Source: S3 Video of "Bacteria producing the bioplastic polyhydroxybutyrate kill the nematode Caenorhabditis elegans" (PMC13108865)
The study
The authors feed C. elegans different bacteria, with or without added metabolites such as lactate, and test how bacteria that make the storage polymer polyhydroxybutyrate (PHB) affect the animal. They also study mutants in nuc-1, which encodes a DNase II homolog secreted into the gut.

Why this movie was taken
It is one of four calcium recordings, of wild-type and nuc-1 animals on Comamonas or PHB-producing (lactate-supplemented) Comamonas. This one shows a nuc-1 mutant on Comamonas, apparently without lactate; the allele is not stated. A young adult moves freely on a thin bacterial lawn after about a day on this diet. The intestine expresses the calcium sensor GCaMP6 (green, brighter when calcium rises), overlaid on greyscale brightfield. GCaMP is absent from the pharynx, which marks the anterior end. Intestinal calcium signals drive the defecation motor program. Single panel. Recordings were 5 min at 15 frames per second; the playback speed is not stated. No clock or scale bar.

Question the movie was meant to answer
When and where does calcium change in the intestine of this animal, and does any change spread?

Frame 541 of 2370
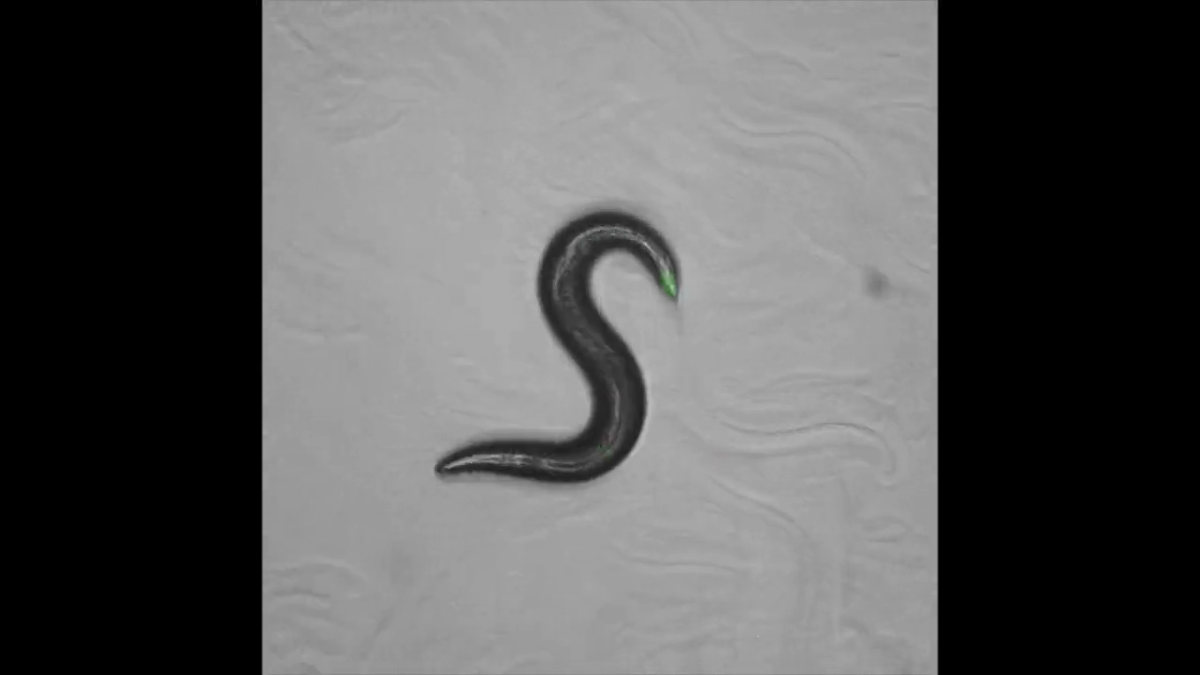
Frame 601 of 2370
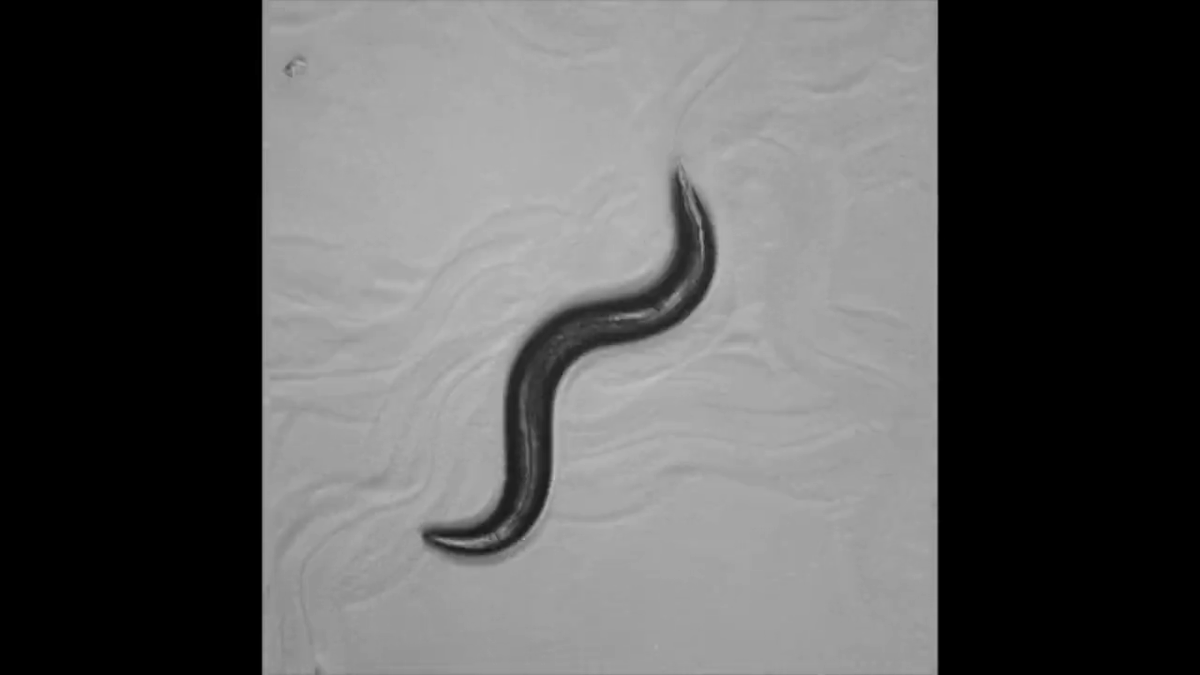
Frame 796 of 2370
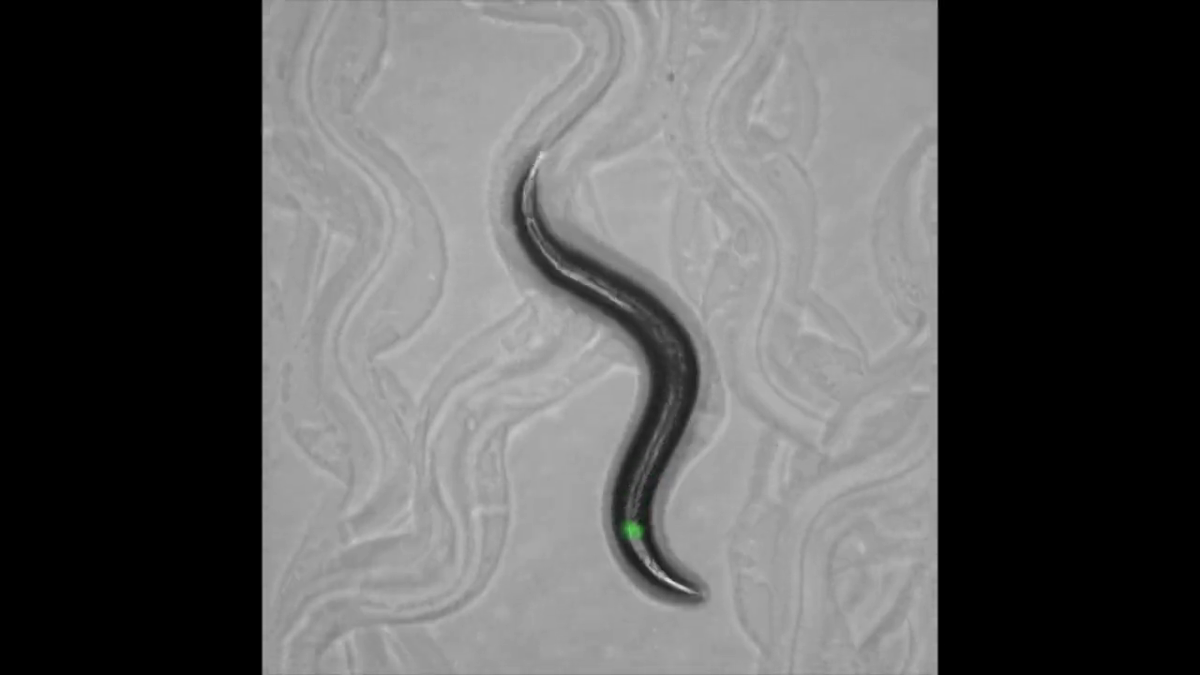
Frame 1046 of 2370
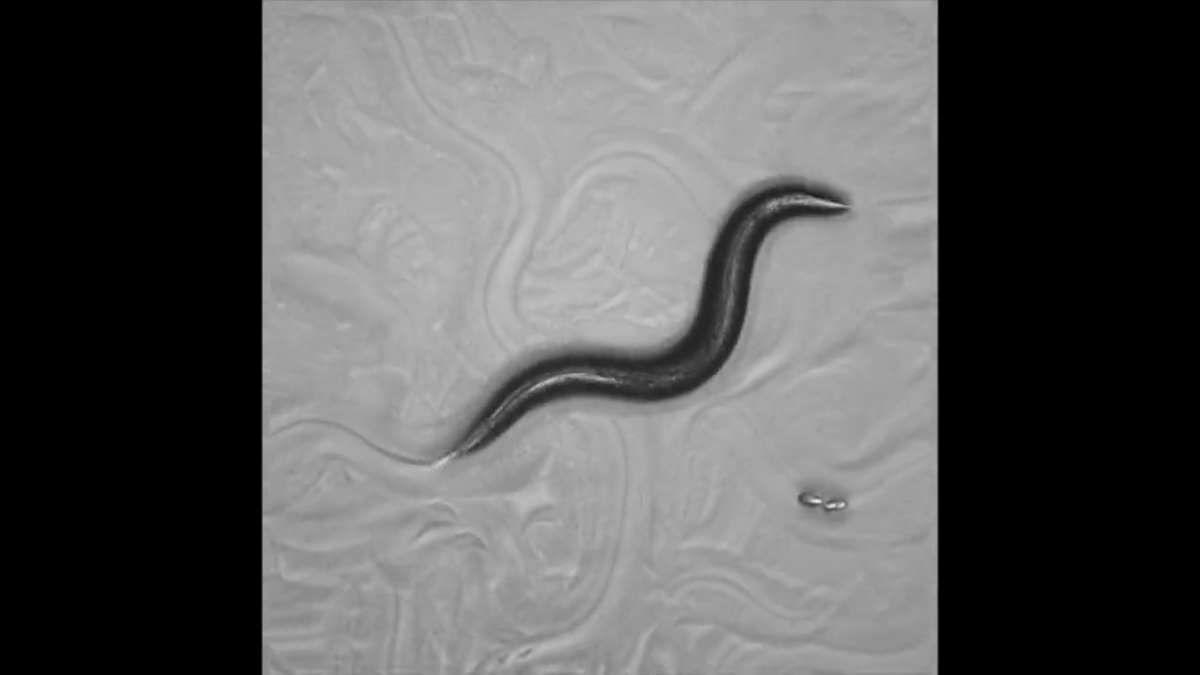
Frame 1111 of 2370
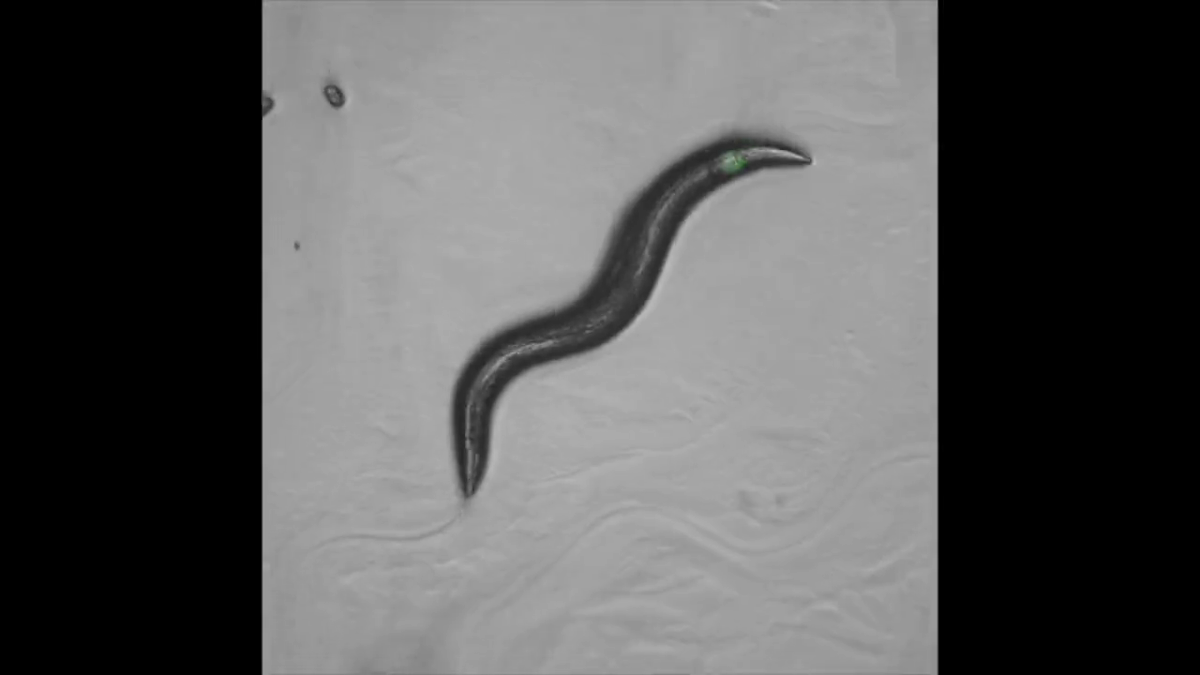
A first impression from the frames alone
The two ends of the gut keep better time than the full-length wave, and a late wave only partly resets them. Onset frames in the notes give intervals of 46-53 s for the front and 46-52 s for the tail. Middle filling is more irregular, at 42-54 s (461, 813, 1193, 1597, 1913, 2301). In the fifth pulse the middle filled about 19 s after the front's onset, against 8-11 s in the others. The next filling then came only about 42 s later, the shortest interval. The next front and tail onsets slipped by only about 3-5 s. If the full wave reset the clock, the whole delay should carry forward. The inference is that a timer expressed at the ends runs partly independently of mid-gut recruitment, which acts as a jittery output. The background does not separate pacemaker from wave. Six cycles, sampling of about 1 s and an assumed 7.5 frames per second limit confidence.

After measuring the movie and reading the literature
Gut-end timing is not generally steadier than waves
In one nuc-1 worm the tail end of the gut lit up at steadier intervals than the full calcium wave over five cycles, but the front end was not clearly steadier and the one wild-type worm that could be tested showed no such advantage.

The gut of C. elegans fires a calcium wave about every 50 s. The reader proposed that both gut ends keep better time than the full wave, and that a late wave only partly resets them. The decisive tests, delaying a wave on purpose and measuring many animals, cannot be run here. There is one worm per condition.

I straightened the gut in every decoded frame. The title card confirms 7.5 frames per second. The wave facts hold: intervals of 47, 50, 54, 42 and 52 s, SD 4.7. The fifth wave followed the longest lead of six, 11 s from the tail (others 1.6-6.4 s) and 14-21 s from the front. Tail onsets were steadier than the wave at 7 of 7 thresholds (SD 1.0-2.8 s), but five intervals give only p = 0.03-0.09, uncorrected. The front was not clearly steadier (SD 2.4-4.0 s, p = 0.09-0.16). Both ends ramp slowly out of a black display floor, so their onsets shift with threshold.

Does a late wave reset the ends? In this worm the delay is carried forward by about half at the lowest threshold and less at higher ones. Simulations show that a fully reset clock and an independent timer can both give this with five cycles. Two measurements here favour a timer: the ratio of tail to wave variability (reached by about 5% of full-reset simulations), and the last tail onset predicting the next as well as or better than the last wave at 4 of 5 thresholds. These go against my reading.

The controls go the other way. In the wild-type worm, over six intervals, the tail is not steadier than the wave (SD 4.4-5.2 against 4.0 s), and the wave is the better predictor of the next tail onset at 5 of 5 thresholds (SD 1.8-2.4 s). Its late wave shifted the next tail onset in full, which meets the reader's own refutation criterion, in one animal. In the nuc-1 worm on PHB-producing bacteria the tail has no precursor in 5 of 5 waves and the front is less regular than the wave. The wild-type PHB movie cannot test the idea. So the pattern recurs in 0 of 2 testable movies.

The source paper displays what is probably this recording in Fig 6C, with early end glow there and in S4B, and plots successive wave intervals in Fig 6D, without comparing ends with middle. The nearest paper I opened reports long defecation cycles followed by short ones and a pacemaker independent of the visible rhythm (PMC2409367). Only the regional comparison is new.

Seen: a steadier tail in one nuc-1 worm, not in one wild-type worm. Untested: whether chance, genotype or a tail timer is the cause.

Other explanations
1. Tail timer partly independent of mid-gut recruitment in this worm (about 20%). For: tail SD lower at 7 of 7 thresholds; tail-to-tail equal to or better than wave-to-tail at 4 of 5; SD ratio simulation. Against: five intervals, chosen after seeing the pattern; absent in 2 of 2 testable other movies; front not clearly steadier.

2. Compensating oscillator, long cycle then short (about 15%, overlaps 1). For: successive wave intervals correlate at r = -0.62 here (four pairs) and -0.44 in S4 (three pairs); published for defecation cycles (PMC2409367). Against: r = +0.21 in wild-type S1 (five pairs); all samples tiny.

3. Display-threshold artefact as sole cause (about 3%); it contributes. For: slow ramps, floor removed, onsets move by seconds. Against: wave timing and the long cycle-5 lead survive the threshold sweep.

4. The deep turn at frames 1573-1589 delayed the fifth wave (untested, about 2% as sole cause). For: it directly precedes the wave; locomotion and defecation are coupled (PMC4657007). Against: the wild-type late wave had no coiling; the other turn, near frame 533, followed a wave, so it cannot test this.

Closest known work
PMC2409367 (opened): nearest. Defecation cycles tend to compensate, long followed by short (r = -0.66 between successive changes), and the authors conclude that a strong pacemaker works independently of the observable rhythm. Same idea; it scored muscle contractions. Left as new: only the regional comparison (tail against mid-gut calcium), in one worm.

PMC4657007 (opened): a locomotion pattern starts 10 s before the posterior contraction, so the program may start earlier; touch, vibration and light reset the clock. No gut-end imaging.

PMC9120479 (opened): gut wave as 'crude pacemaker' without well-defined initiation points; no end-versus-middle intervals in the passages read.

PMC9374441 (opened): posterior (int9) calcium in channel mutants; no reset by wave delay in the passages read.

Nehrke 2008, Teramoto & Iwasaki 2006, Peters 2007, Espelt 2005: seen only as citations, not returned by search, and may contain regional timing.

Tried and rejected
Threshold sweep (tail result survives 7 of 7 in direction; front weak). Repeated or spliced frames (none). Wrong frame rate (7.5/s confirmed). Orientation flips at turns (corrected). Slope as a phase-response test (simulation shows it undiagnostic with five cycles). S4 front at low thresholds (it glows almost throughout, so onset is undefined; the script stopped with an error at the tail's higher thresholds). S2 not analysed for intervals. Eight literature searches; six after the first two did not return the primary gut-wave papers.

